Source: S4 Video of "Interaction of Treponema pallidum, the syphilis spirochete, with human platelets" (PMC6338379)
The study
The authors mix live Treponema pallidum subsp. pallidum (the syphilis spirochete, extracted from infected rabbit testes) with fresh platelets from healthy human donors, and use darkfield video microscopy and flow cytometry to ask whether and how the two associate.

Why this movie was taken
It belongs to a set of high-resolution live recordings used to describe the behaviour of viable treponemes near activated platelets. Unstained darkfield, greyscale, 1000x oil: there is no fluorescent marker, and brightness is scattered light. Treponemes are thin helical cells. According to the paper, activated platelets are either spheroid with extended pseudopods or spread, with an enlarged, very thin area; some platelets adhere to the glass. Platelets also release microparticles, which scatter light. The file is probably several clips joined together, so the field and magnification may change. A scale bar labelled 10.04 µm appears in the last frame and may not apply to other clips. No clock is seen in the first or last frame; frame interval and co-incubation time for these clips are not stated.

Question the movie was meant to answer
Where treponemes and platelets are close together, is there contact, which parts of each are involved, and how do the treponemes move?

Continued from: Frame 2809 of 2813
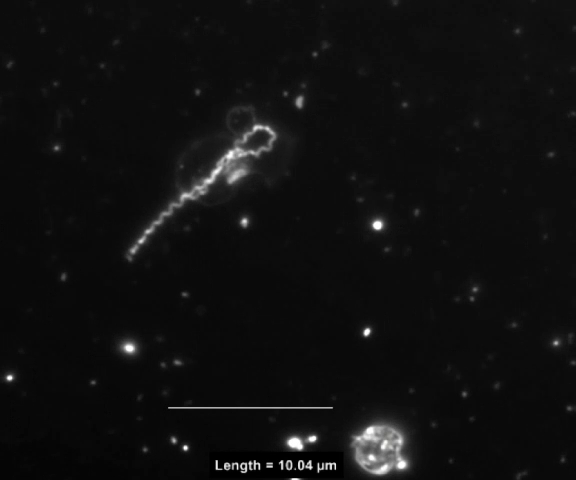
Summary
Live *T. pallidum* stay at activated platelets while they keep bending, rolling and sometimes sliding. The movie joins seven fields; with no clock, times are frame numbers. Periplasmic flagella, known from other work, probably drive the motion.

- 1 to about 234: a treponeme flexes with one end steady at the platelet margin and the other repeatedly shifting along it.
- 235 to about 553: coils beat along a margin, hinging at one stretch and alternating between two postures at least a dozen times.
- About 556–1123: a closed ring keeps alternating postures without travelling.
- About 1126–1519: a loop's two arms tend to switch together between two arrangements at the platelet, again and again.
- 1525–1675: one body climbs another held at a platelet.
- 1681–2047: one cell slides past the platelet in spurts, stalls from about 1880, and stays active.
- 2053–2809: two cells of about 10 µm slide apart across a sheet to span 20 µm, slide back and fold up, then partly unfold.

The platelets stay spread and show no clear engulfment or lasting deformation; no treponeme is seen to leave its platelet completely.

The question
The movie answers this partly. Contact is likely, but projection cannot exclude overlap, and the platelet edge is never visibly tugged. Staying put is weak proof by itself: in another recording of the study (S6) unattached treponemes drift past platelet-held ones, yet in S5 a treponeme away from any platelet also keeps its place. Treponemes appear to meet platelets by an end (1–234, 1126–1519, 1525–1675) or along the body (235–553, 556–1123, 2053–2809). On the platelet, the thin margin is involved most often, then the sheet (1, 1126–1519, 2053–2809), a dense ridge (1126–1519) and a granule-rich edge (1525–1675). Pseudopods are not clearly the contact site.

Movement is answered best: treponemes undulate, roll, flex and curl in place, and slide lengthwise in 1525–1675, 1681 to about 1880 and 2053–2809. Contacts shift or slip (1–234, 1126–1519, 2053–2809). The molecules involved are not shown.

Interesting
1. Treponemes slide along neighbours near a platelet (1525–1675), and one passes the platelet before stalling (1681–2047). Platelet-bound cells might thus gather others, but tangles of 2–10 treponemes are also common without platelets (PMC6020297). I am fairly confident of the sliding, not of recruitment. Differently labelled treponemes, tracked with and without platelets, would test it.

2. One cell crosses a platelet lengthwise and then goes back without turning round, its length staying near 10 µm (2066–2166, 2416–2566). A reversal of flagellar drive could do this, or pull from the neighbour it overlaps. I am fairly confident of the reversal, unsure of its cause. Labelling each cell differently and tracking its wave direction would separate these.

3. Thin-walled rings, about 1.7 µm across where a scale bar allows, recur beside platelets (1519, 1675, 2047, 2809). They may be ballooned membrane, a form procoagulant platelets take on collagen (PMC6012506); I am confident they recur, unsure what they are. CD41 and annexin V staining, with and without treponemes, would test their origin and any link to the bacteria.

